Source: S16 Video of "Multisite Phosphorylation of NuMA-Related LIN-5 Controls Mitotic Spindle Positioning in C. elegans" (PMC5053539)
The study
The authors change amino acids of LIN-5, a NuMA-related protein, that are phosphorylated in the living worm, and test what this does to spindles, chromosome segregation and the motor dynein in C. elegans.

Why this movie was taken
It is part of a set comparing meiotic embryos with different forms of LIN-5. Here threonines 168 and 181 are replaced by alanine, which cannot be phosphorylated (lin-5[T168A,T181A]). The mothers also carry an egfp::lin-5 copy, and egfp RNAi was used to remove that functional protein, leaving the mutant form. Shown is the GFP::tubulin channel (grey, microtubules, including the meiotic spindle); the embryo also carries mCherry::DHC-1 (dynein heavy chain), shown in a separate movie. Single panel, wide-field microscopy, 100x lens, 20°C, images without background subtraction. Anterior is to the left. One frame every 10 s, 37 frames. No clock or scale bar in the frames.

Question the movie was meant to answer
How do the shape, position and orientation of the meiotic spindle behave over time in this mutant?

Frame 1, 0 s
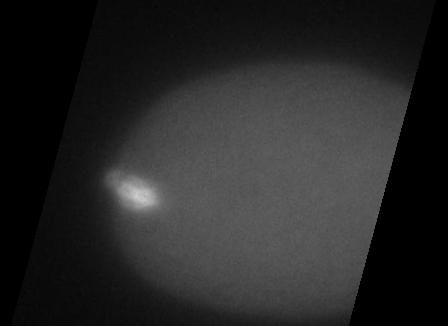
This is a newly fertilised *C. elegans* egg completing the female meiotic divisions. GFP::tubulin marks a small spindle at the anterior cortex and the unpolymerised tubulin that fills the cytoplasm. Oocyte spindles lack centrosomes, so motors and crosslinkers gather microtubules around the chromosomes and focus the poles. In wild type, the spindle lies roughly parallel to the cortex at metaphase, shortens as the anaphase-promoting complex becomes active, and turns perpendicular so that one chromosome set can be expelled in a polar body. That rotation requires dynein, which LIN-5 and its partner ASPM-1 help bring to the poles. Here, LIN-5 that cannot be phosphorylated at T168 and T181 is left to do this work, testing whether those sites matter for spindle shape and rotation.

The egg has already assembled a dense, oval microtubule array at the anterior cortex. It is about as long as the spindle at the start of the paper's wild-type movie, so it has probably not shortened yet. That wild-type spindle lies along the cortex, whereas this one points inward at about 65° to it. A turn coupled to shortening is therefore an unlikely reason for the tilt; a misplaced metaphase spindle or an early turn fits better. A dimmer lobe at its cortical end could be a pole tilted out of focus, or a polar body, which would make this meiosis II. A single frame cannot settle the stage or whether the spindle is still turning.

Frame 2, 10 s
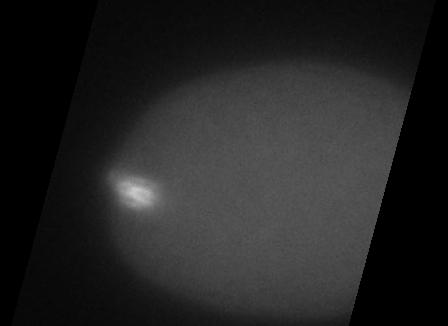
The spindle holds its place and tilt at the anterior cortex over these 10 s, with no clear rotation, shortening or pole separation. In wild type, rotation and shortening take on the order of minutes, so one interval this short cannot tell a stalled spindle from one that is moving slowly or has already turned.

The microtubules inside it now look more like lengthwise bundles, with a bright central strand and fainter ones beside it separated by darker gaps. In other work on *C. elegans* oocytes, bundles run along the sides of the chromosomes, so the gaps may be where chromosomes exclude tubulin, though no chromosome marker is shown here. The whole spindle is slightly dimmer and its edges softer, so a small focus shift could explain the new texture as easily as bundling. The cortical lobe has also faded but remains continuous with the spindle, leaving both readings of it open.

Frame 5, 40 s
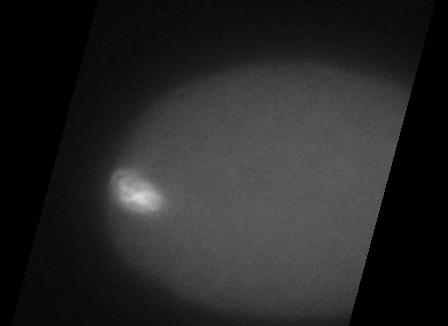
The spindle now appears as one broad, continuous microtubule array that reaches the anterior cortex. Between 20 and 30 s the dim cortical lobe filled in, and by 40 s it is a rounded, sharply outlined end of the same oval. This favours the earlier reading that it was part of the spindle lying out of focus, and weakens the polar body idea, so meiosis II is no longer suggested by it. Growth seems a poor explanation for so quick a change; more likely the spindle tilted or shifted in depth, or the focus moved, so its apparent lengthening should not be taken as elongation.

The microtubules form a mesh with small dark gaps, probably where chromosomes exclude tubulin, and neither end is drawn to a point. The ends of the spindle in the paper's wild-type movie look just as blunt at this resolution, so the bluntness is not evidence of weak pole focusing. The axis remains oblique to the cortex, with no clear rotation towards perpendicular. The spindle also keeps its full length, so APC-driven shortening has not visibly begun.

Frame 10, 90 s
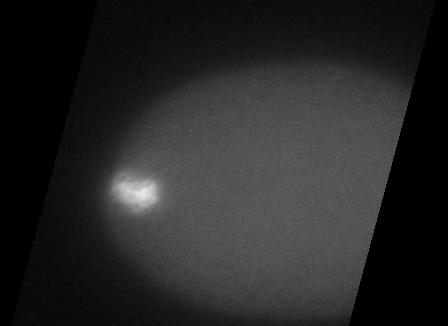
The spindle turns closer to perpendicular to the anterior cortex while keeping its length. Its axis swings from roughly 65-70° to about 80° from the cortex, mostly by 60 s, then wobbles by a few degrees until 90 s. Its cortical end keeps its place, and the array is no shorter than at 40 s.

In wild type, APC-dependent shortening comes before dynein-driven rotation. A swing in a full-length spindle is therefore unlikely to be that late rotation; it could be a loosely held spindle rocking on its cortical end, or early dynein pulling. A tilt in depth could also contribute.

The array broadens slightly and its tubulin signal rises by about a quarter relative to the cytoplasm. In other work, microtubule number nearly doubles between metaphase and early anaphase (PMC8225387), and the signal also climbs before shortening in the paper's wild-type movie, so new microtubules are a plausible cause, although better focus would look similar. The inner end is broad and slightly notched, which could be loose gathering or a side bundle coming into focus.

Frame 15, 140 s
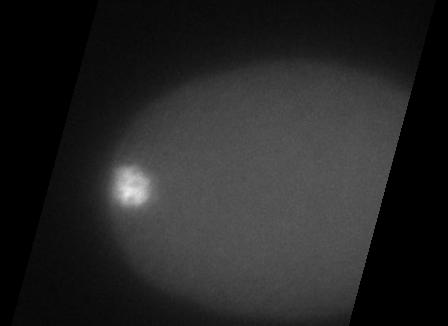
The spindle changes from an inward-pointing oval to a nearly round microtubule mass, still held against the anterior cortex. After about 110 s its inner end draws back, so that by 140 s it reaches about a quarter less far along the egg's axis. This fits the onset of APC-dependent shortening.

The axis tips back from about 80° to about 60° from the cortex by 120-130 s, and by 140 s no clear axis remains, so the earlier swing was not a stable, completed rotation. In wild type, shortened spindles also become almost round, so this shape alone is not a defect.

Between 110 and 130 s a dim tuft of microtubules appears beside the main array. It does not vanish: by 140 s its area has brightened and become part of the round mass, whose centre shifts sideways and whose breadth along the cortex jumps within 10 s. A spindle rolling so that an out-of-focus part comes into the focal plane explains this better than shortening alone, and a splayed bundle drawn in is the alternative. Tubulin alone does not show whether chromosomes have begun to separate.

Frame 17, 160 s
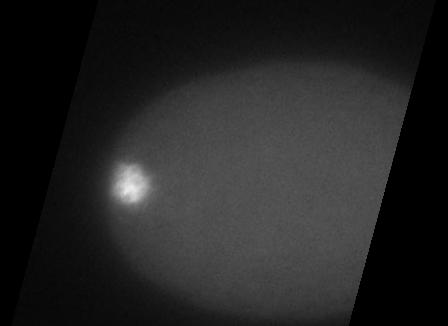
The spindle stays compact and nearly round against the anterior cortex, so the fast phase of shortening appears to have ended, or at least paused. Its width and height are almost unchanged over these 20 s, and it has neither re-extended nor developed a clear long axis. Persistence over several frames makes a brief tumble through an end-on view less likely as the reason for the roundness, though a spindle that stays end-on would still look this way.

Inside, the brightest microtubules lie in a patch toward one side, and the finer bundles and dark gaps rearrange from frame to frame. Meiotic microtubules turn over within seconds, which could account for this, but so could small focus changes.

In wild type, chromosomes begin to separate in a shortened spindle like this before it elongates, and microtubules then become densest between them rather than leaving a gap (PMC8225387). A dense, compact array could therefore be late metaphase or early anaphase, and tubulin alone cannot tell which.

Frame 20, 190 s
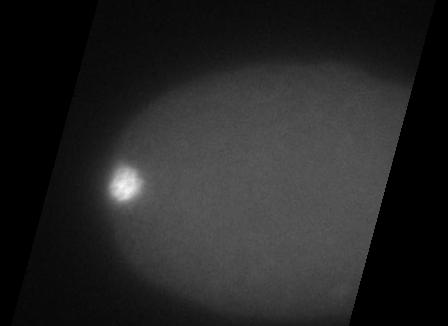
The spindle is compacting and moving closer to the anterior cortex. Its inner face retracts while its cortical face also advances, a little more than half as far, against an egg outline that hardly moves. So the whole spindle shifts outward as well as shrinking, and contraction around a fixed cortical attachment is not enough. Most of the shrinkage happens by 180 s, with little further change by 190 s.

The mass becomes smaller both across and along the egg's axis, and its total tubulin signal falls by about 15% while its peak brightness holds. Net microtubule loss at constant density fits this, although a depth shift could contribute. In wild type, dynein brings the shortened spindle's pole against the cortex, so the approach could mean that some pulling persists with this mutant LIN-5; cytoplasmic movement pushing the spindle outward is another possibility.

The interior is more evenly bright, with short bundles that show no dominant direction. The orientation therefore remains unreadable, and tubulin alone does not show whether chromosomes are separating.

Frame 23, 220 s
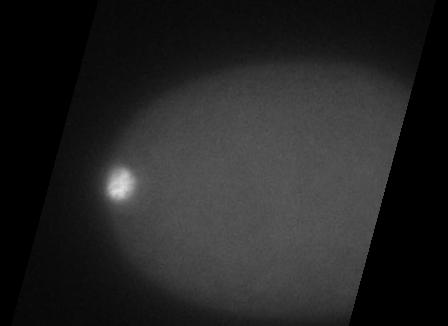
The spindle is now losing microtubules quickly. Its total tubulin signal falls by nearly a third in 30 s while the cytoplasmic tubulin stays level, so bleaching cannot explain it, though slight defocus could add to it. In other work, wild-type spindles lose about half their polymer between early and mid anaphase (PMC8225387), and this loss would fit that progression.

The array shrinks most along the egg's anterior-posterior axis: its inner face retracts steadily toward the cortex, while its extent along the cortex falls less. The round mass becomes a small oval lying broadside to the cortex, within about 20° of it.

This oval does not reveal where the poles are. In the paper's wild-type movie, a shortened spindle that has turned is also wider along the cortex than it is deep, so the pole-to-pole axis could be the short one. If rotation has failed, the long dimension could instead be a pole-to-pole axis parallel to the cortex. Short internal strands do not decide between these, and a tilt in depth remains possible.

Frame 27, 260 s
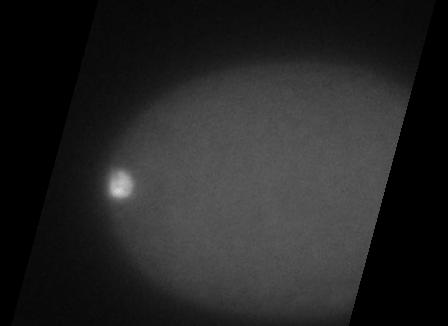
The spindle is now shrinking along the cortex as well as along the egg's axis, so the broadside oval of 220 s becomes a smaller, blunter, nearly equal-sided mass. This happens gradually over the 40 s while the cortical attachment holds. Its total tubulin signal falls by about 40% while the cytoplasmic tubulin does not, which strengthens the case for net depolymerisation over bleaching, with some defocus still possible.

Shortening of the broad dimension can be read two ways. If rotation failed, it is pole-to-pole shortening of a spindle parallel to the cortex; if the spindle has turned, it is narrowing of the array as microtubules are lost. The cortical face is now flatter, as might be expected of a broad pole pressed against the cortex, which mildly favours the turned spindle but does not prove it.

The interior bundles are less distinct, with a brighter patch near one cortical corner. The spindle has not re-elongated. Chromosome separation may still be under way unseen, because wild-type anaphase spindles lose polymer like this while staying short, and fill the space between the chromosome sets with microtubules (PMC8225387).

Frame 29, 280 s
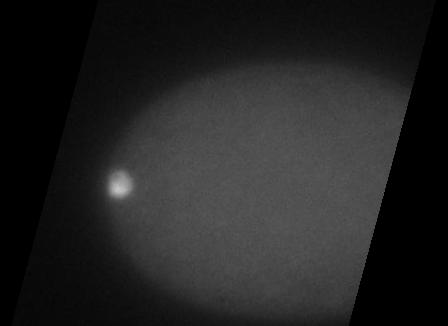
The spindle keeps shrinking. It holds its size until 270 s, then loses about a tenth of both its length and its width by 280 s, leaving a small, rounded mass on the anterior cortex. Its total tubulin signal falls by nearly a fifth relative to the cytoplasm over the 20 s, so microtubule loss continues.

The cytoplasmic tubulin also dims by about 5% at 280 s, so part of the visible darkening is illumination or focus. Allowing for that, the brightest part of the spindle stays about as dense as before: the array is losing microtubules by drawing in its outline rather than by thinning inside a fixed one.

The remaining microtubule signal is strongest on the same cortical side as the patch at 260 s and weaker across the rest. This contrast is less marked at 270 s, so it is not yet a steady trend. It could reflect uneven microtubule loss or a tilted spindle with one part nearer focus.

The spindle does not re-elongate. With no clear pole axis, the completeness of rotation remains unresolved, and tubulin alone does not show whether chromosomes are separating.

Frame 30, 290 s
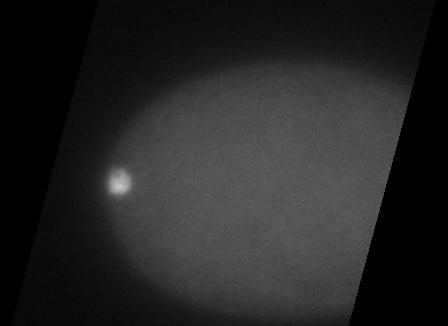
The spindle continues to compact against the anterior cortex. Its inner face draws in, its outline loses nearly a tenth of its area, and its tubulin signal relative to the cytoplasm falls again, by about 15%. The cytoplasm is a little brighter in this frame, which is why the spindle does not look dimmer. Net microtubule loss is therefore continuing rather than pausing.

The whole mass also slips sideways along the cortex by about a tenth of its length while the egg outline hardly moves. A loosely held spindle drifting with the cytoplasm would do this, and a small tilt could look similar over one interval.

The microtubule signal is more even: the brightest part now lies nearer the middle, with a weaker zone remaining on the opposite side. This weakens the idea of lasting microtubule loss from one side and fits rapid turnover or a changing tilt better.

No pole axis or elongation has appeared, so rotation and chromosome separation both remain unresolved.

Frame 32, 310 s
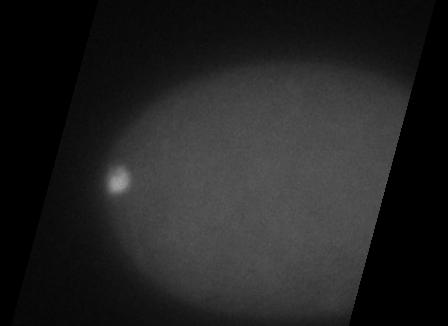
The spindle keeps losing microtubule signal and has shifted from a rounded block to a slightly narrower oval, with its long axis running obliquely along the anterior cortex. The oval is already apparent at 300 s and slightly clearer at 310 s. Its long dimension barely grows, so this is not convincing anaphase elongation; a small turn or tilt could produce the same outline. The sideways slip along the cortex continues slightly.

The cytoplasmic tubulin is a few percent dimmer at 310 s, so illumination contributes, but the spindle loses about a quarter of its signal relative to the cytoplasm over these 20 s. Net microtubule loss is therefore the main cause. In wild type, polymer falls as anaphase proceeds, so this would fit APC-driven progression.

The remaining microtubules are densest at one end of the oval, and the other end is fainter. Faint dark gaps inside could be chromosomes excluding tubulin. If the oval's axis is pole to pole, rotation is incomplete. It could equally be a midzone array wider than it is long, as in the turned spindle of the paper's wild-type movie, so the outline alone cannot show that.

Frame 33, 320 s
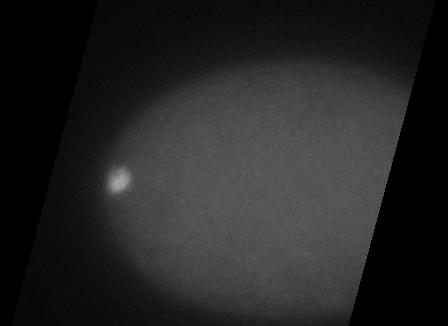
The spindle remains a small oval held obliquely against the anterior cortex, with no clear elongation, shortening or separation over these 10 s. Its slope looks slightly more pronounced because the inner shoulder fills out a little, but a small tilt could do this as easily as rotation. The oblique outline has now lasted from 300 s, so it is probably more than a one-frame fluctuation, although it still does not show where the poles lie.

The microtubules are spread more evenly, and the dense end seen at 310 s has merged into a broader central patch. As at 290 s, the asymmetry does not last, which fits rapid turnover or changing tilt better than loss from one pole.

The spindle looks no dimmer, but the cytoplasmic tubulin is several percent brighter, so relative to it the spindle has still lost about a tenth of its signal. Microtubule loss probably continues at a modest pace. Neither chromosome separation nor completed rotation can be read from this outline.

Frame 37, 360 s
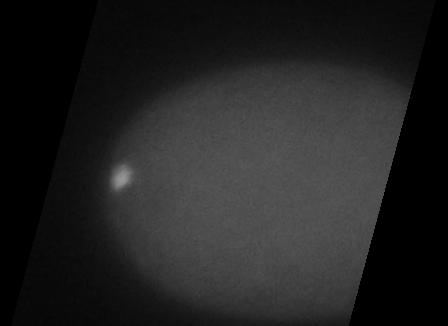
The spindle narrows into a clearer oval lying along the anterior cortex, tilted about 25° from it. Most of the narrowing is over by about 340-350 s, and the oval's length barely changes. The spindle is therefore losing or repacking microtubules across its width rather than elongating, though a tilt could contribute. Its signal falls by about a quarter relative to the cytoplasm, and the mass keeps sliding slowly along the cortex against a still egg outline.

A bright central band follows the oval's long axis. If it represents bundles running pole to pole, perpendicular rotation has not been achieved. However, in the paper's wild-type movie the turned spindle also ends as a small oval along the cortex, within about 6° of it, whereas in the LIN-5-depleted one it ends nearly perpendicular to the cortex. This outline is thus closer to the wild-type one, though more tilted, and may be a midzone array lying across the spindle axis. It is not evidence that rotation failed.

By the end of the movie, this mutant spindle has shortened strongly, lost most of its tubulin signal and remained near the anterior cortex without re-elongating. Shortening clearly works; stable rotation is not demonstrated, and chromosome separation remains beyond what tubulin shows here.

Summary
In *C. elegans* oocytes, motors and crosslinkers build the meiotic spindle without centrosomes. In wild type, the anaphase-promoting complex (APC) triggers shortening, dynein gathers at the poles and turns the spindle perpendicular to the cortex, and chromosomes then separate. Here LIN-5 that cannot be phosphorylated at T168 and T181 has to support dynein.

The spindle began as a full-length oval pointing inward at about 65° to the anterior cortex (0-40 s). It swung to about 80° by 60 s without shortening, tipped back to about 60° by 120-130 s, and was a nearly round mass by 140 s. After a pause near 160 s it shrank and moved closer to the cortex, leaving a small oval broadside to it at 220 s. Shrinkage then continued through 280-290 s, and the spindle narrowed into a dim oval along the cortex by 360 s while sliding slowly sideways. Its total tubulin signal relative to the cytoplasm rose until about 110 s, stayed high to 160 s and then fell almost 90%, so microtubules were lost. Wild-type spindles also gain microtubules in early anaphase and then lose polymer (PMC8225387), so this embryo may have entered anaphase. No re-elongation appeared.

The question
The movie answers this partly. Shape is clear: the spindle shortens strongly from a long oval (0, 90 s) to a small compact mass (220, 290 s), so this mutant LIN-5 does not block shortening. Position is also clear: the spindle stays at the anterior cortex, approaching it after 160 s. Orientation is only partly answered. Before shortening, the spindle already points inward, whereas the one in the paper's wild-type movie lies along the cortex until it is short. The final oval lies about 25° from the cortex. The turned wild-type spindle also ends along the cortex, within about 6°, and the LIN-5-depleted one ends nearly perpendicular to it, so this outline is closer to wild type but does not locate the poles. Without pole or chromosome markers, depth information or frames through polar body formation, the movie shows neither successful nor failed rotation.

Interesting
1. In the paper's movie of dynein in this same embryo, dynein spreads over the spindle and fades by about 220 s, without clear polar caps. In its wild-type movie, dynein forms two bright polar caps as the spindle becomes round and turns. The mutant LIN-5 may therefore fail to concentrate dynein at poles. Confidence is moderate, from one embryo each, and poles facing the lens could hide caps. Three-dimensional imaging of dynein with ASPM-1 in several mutant and control embryos would test this.

2. The early swing came before shortening and was not held, whereas wild-type rotation follows shortening. The spindle may rock on its cortical end, or dynein may act early but weakly. The cortical association lasted throughout, so tethering may be separable from stable rotation. Persistence is well supported, the mechanism is a guess. In other work kinesin-1 drives the spindle outward, apparently by carrying yolk granules inward (PMC12475937); acute depletion of kinesin-1 or dynein in this mutant could test which one keeps it there.

3. A tuft of microtubules appeared beside the spindle at 110-130 s and became part of the round mass by 140 s. It may be a splayed bundle drawn in, as dynein or LIN-5 loss splays poles in other work (PMC8963883), or a part of the spindle rolling into focus. Confidence is low. The blunt ends do not decide it, since they look much the same in the wild-type movie. Comparing tuft frequency in depth stacks of control, mutant and phosphomimetic spindles would test this.

